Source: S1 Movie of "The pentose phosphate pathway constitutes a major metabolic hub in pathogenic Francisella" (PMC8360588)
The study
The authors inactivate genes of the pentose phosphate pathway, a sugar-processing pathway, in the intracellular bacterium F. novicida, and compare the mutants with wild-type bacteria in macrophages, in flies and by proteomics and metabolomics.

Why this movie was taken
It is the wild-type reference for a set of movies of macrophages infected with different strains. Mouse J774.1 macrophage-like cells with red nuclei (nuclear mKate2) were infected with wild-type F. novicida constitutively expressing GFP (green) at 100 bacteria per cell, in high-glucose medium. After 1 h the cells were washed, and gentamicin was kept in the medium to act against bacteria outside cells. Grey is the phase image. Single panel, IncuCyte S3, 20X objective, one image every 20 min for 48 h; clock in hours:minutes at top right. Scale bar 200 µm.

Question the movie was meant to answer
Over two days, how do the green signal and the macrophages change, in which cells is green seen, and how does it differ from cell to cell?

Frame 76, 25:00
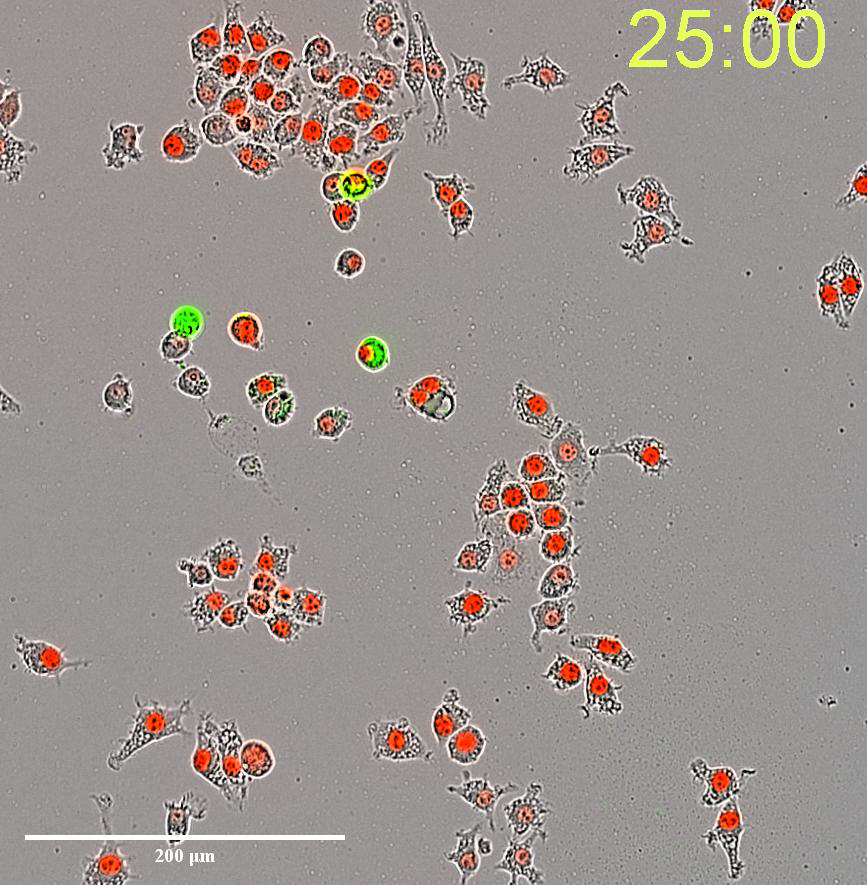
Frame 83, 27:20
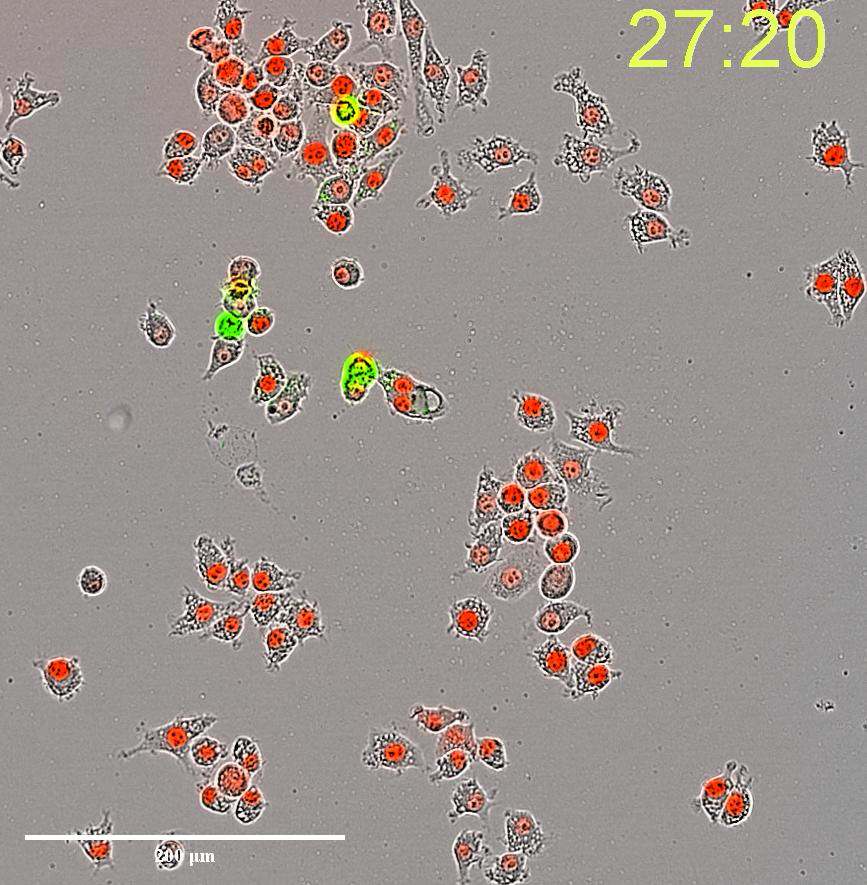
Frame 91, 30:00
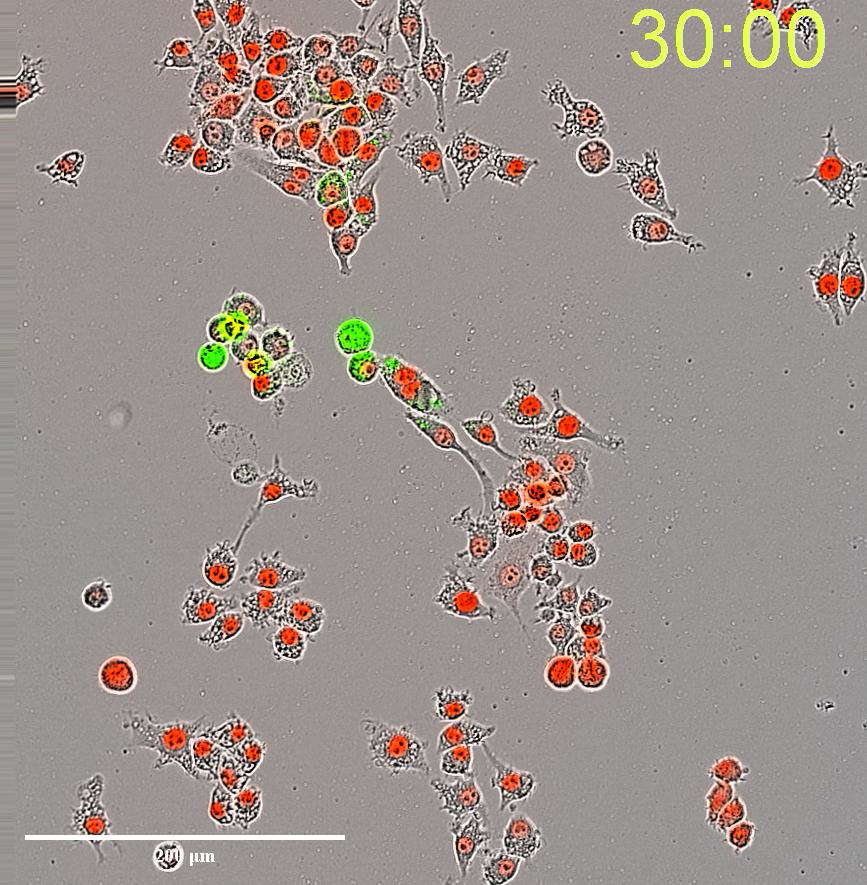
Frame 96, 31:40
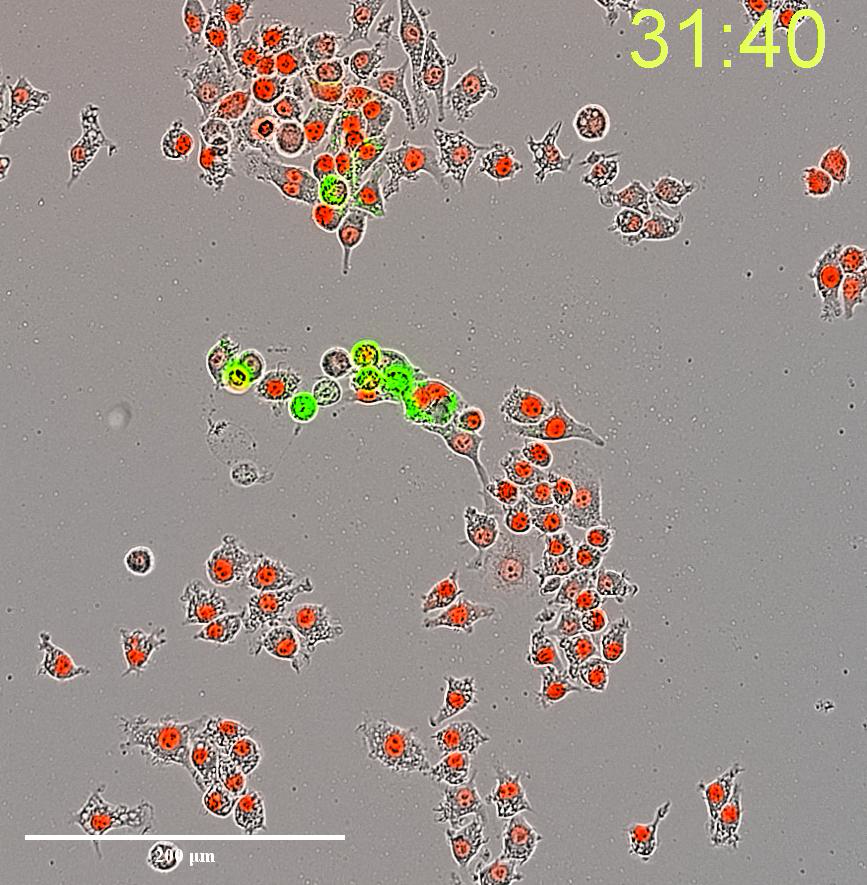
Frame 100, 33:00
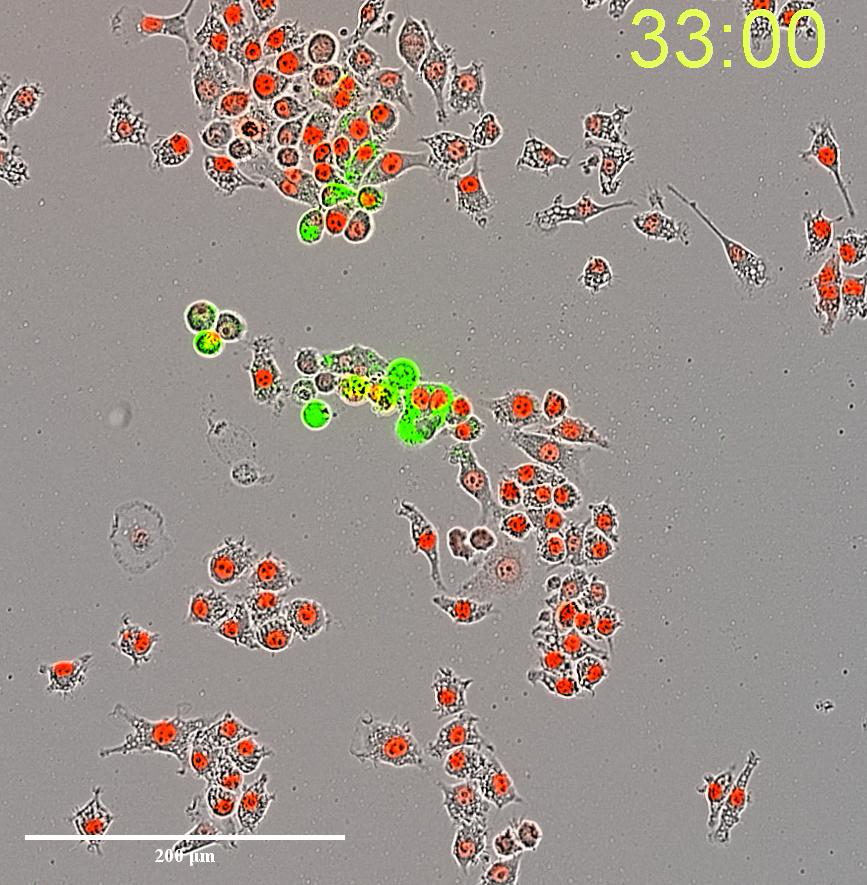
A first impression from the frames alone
Infected hosts spend hours with mKate2 mixed through an intact rounded body, then lyse: a stalled-mitosis-like state?. The first loaded macrophage divides within about one 20 min interval of nuclear mixing (12:20 to 12:40). The carrier is instead rounded with mKate2 and GFP mixed from about 24:40 and still looks so at 27:20, then bursts near 28:20 without dividing. The probable binucleate host shows mixed signal from 34:40, briefly becomes two-lobed without separating, and balloons at 41:00. GFP-dark ballooning cells lose mKate2 within about an hour, so a long mixed phase with mKate2 retained implies an open or leaky nuclear envelope inside a plasma membrane that still holds protein. A mitotic block, or nuclear-envelope failure before lysis, would be a different route to death from fast leakage. Out-of-focus GFP lying over the nucleus of a rounded cell is the main alternative.

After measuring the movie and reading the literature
Rounded infected cells: nucleus hidden, not dissolved
Some heavily infected macrophages round up and look yellow for hours before bursting, but in all five such cells examined a separate nucleus could be seen before, during or at the end of that phase, so overlapping, blurred colours explain it better than a stalled division or a leaking nucleus.

Two heavily infected macrophages in this movie round up, turn yellow in the red-green overlay and burst hours later without dividing. The first reader took the yellow as nuclear protein mixed through the cell, and suggested a stalled mitosis or a leaking nuclear envelope. The decisive tests, separate channels, optical sections and nuclear-envelope or mitotic markers, are not available. What can be tested speaks against mixing, but does not exclude a late leak.

Ordinary division gives a reference. GFP-dark cells entering mitosis become evenly red discs and split: 41 of 42 automatically found runs lasted one or two frames, 20-40 minutes.

The carrier is not mixed at the stated start. At 24:40 and 25:20 an orange nucleus with nucleolus-like spots is still distinct inside it. Red and green centres lie 5-6 px apart at first, then 3-4 px, and come together only from about 25:20-25:40. By then it sits on the cluster with a broad halo. Its red is less even than in 44 mitotic frames (coefficient of variation 0.35-0.49, against 0.21-0.31) and reaches farther out (0.26-1.19 of the inner level, against 0.09-0.16). Neighbouring nuclei and saturation inflate these numbers. Against my reading, the red did become more even than before, and no nucleus is resolved in the eight frames before the burst at 28:20.

The large host has two nuclei until 34:00. It then rounds, flattens near 35:20, rounds again and stretches into two lobes near 39:20-40:20. A cell held in mitosis should not do this (inference). In the balloon at 41:00 at least one compact red body is visible; a second is probably a neighbour's nucleus.

In the ΔtalA movie all three yellow round cells followed show a discrete nucleus in some frames. One shows two nuclei, hides them for a frame, then shows red nuclear bodies again, although its identity over 20 minutes is inferred. The other three mutants have too few loaded cells to test it.

The source paper plots populations and bulk cytotoxicity, and in what I examined says nothing of this. Macrophages that swell and keep nuclei through lysis are known in pyroptosis; how cells die here is untested.

In 5 of 5 cells examined a discrete nucleus is visible before, during or at the end of the yellow phase. I conclude, at about 85%, that tall, GFP-saturated cells hide their nuclei. A leak in the carrier between 25:40 and 28:00 remains possible.

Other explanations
1. Mitotic arrest (about 3%). For: rounding far longer than the 20-40 min baseline. Against: nucleolus-like spots in an eccentric nucleus at 75 and 77; re-flattening of the large body; red less even than in 44 mitotic frames. Untested: no mitotic marker.

2. Nuclear-envelope leakage inside an intact cell well before lysis (about 7%). For: CV falls and correlation rises at 78-86; no nucleus resolved in 8 frames. Against: discrete nucleus at 77; compact red body at lysis in the large host; red nuclear bodies seen again in S5. Untested: no lamin marker or separate channels.

3. A carrier lying on, or taken into, another cell whose nucleus lends the red (about 5%). For: it climbs onto the cluster and red caps flank it at 79-84. This too would be overlap, not mixing.

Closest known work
Nearest opened: PMC5682879 (passages), time-lapse of pyroptotic mouse macrophages; swelling and death are separable from lysis, and it cites that the gross nucleus is retained. Same: swelling before rupture with nuclear structure kept. Differs: an inflammasome trigger, not Francisella, no mKate2; the death pathway here is unknown.

PMC10611922 (opened, passages): organelles, including nuclei by H2B, are retained in pyroptotic corpses. Differs: biochemical and dye assays.

PMC4786427 (opened, passages): GFP-Francisella-loaded J774 cells move to neighbours and pass on bacteria; chromosome segregation in infected BMDMs mentioned as data not shown. Differs: no arrest or nuclear mixing in the passages read.

PMC7486936 (abstract opening only, from search): nuclear HMGB1 released only on lysis.

Searches 30, 37 and 38 returned no Francisella mitotic block. Left as new: nothing established.

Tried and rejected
Unmixing as proof of mixing or of its absence: rejected, because the composite saturates. Counting both compact red bodies at frame 125 as the host's nuclei: rejected, one follows from a neighbour's nucleus at 121-124. The first loaded cell at 12:20 as a nuclear-mixing reference: weak, an orange central patch is still distinct at frame 38. Mitotic control of a check: failed through swapped coordinates; rerun correctly in a check. Outer/inner red ratio as a sole test: rejected, since it is also high at frame 74 with a visible nucleus. Repeated frames: none found.

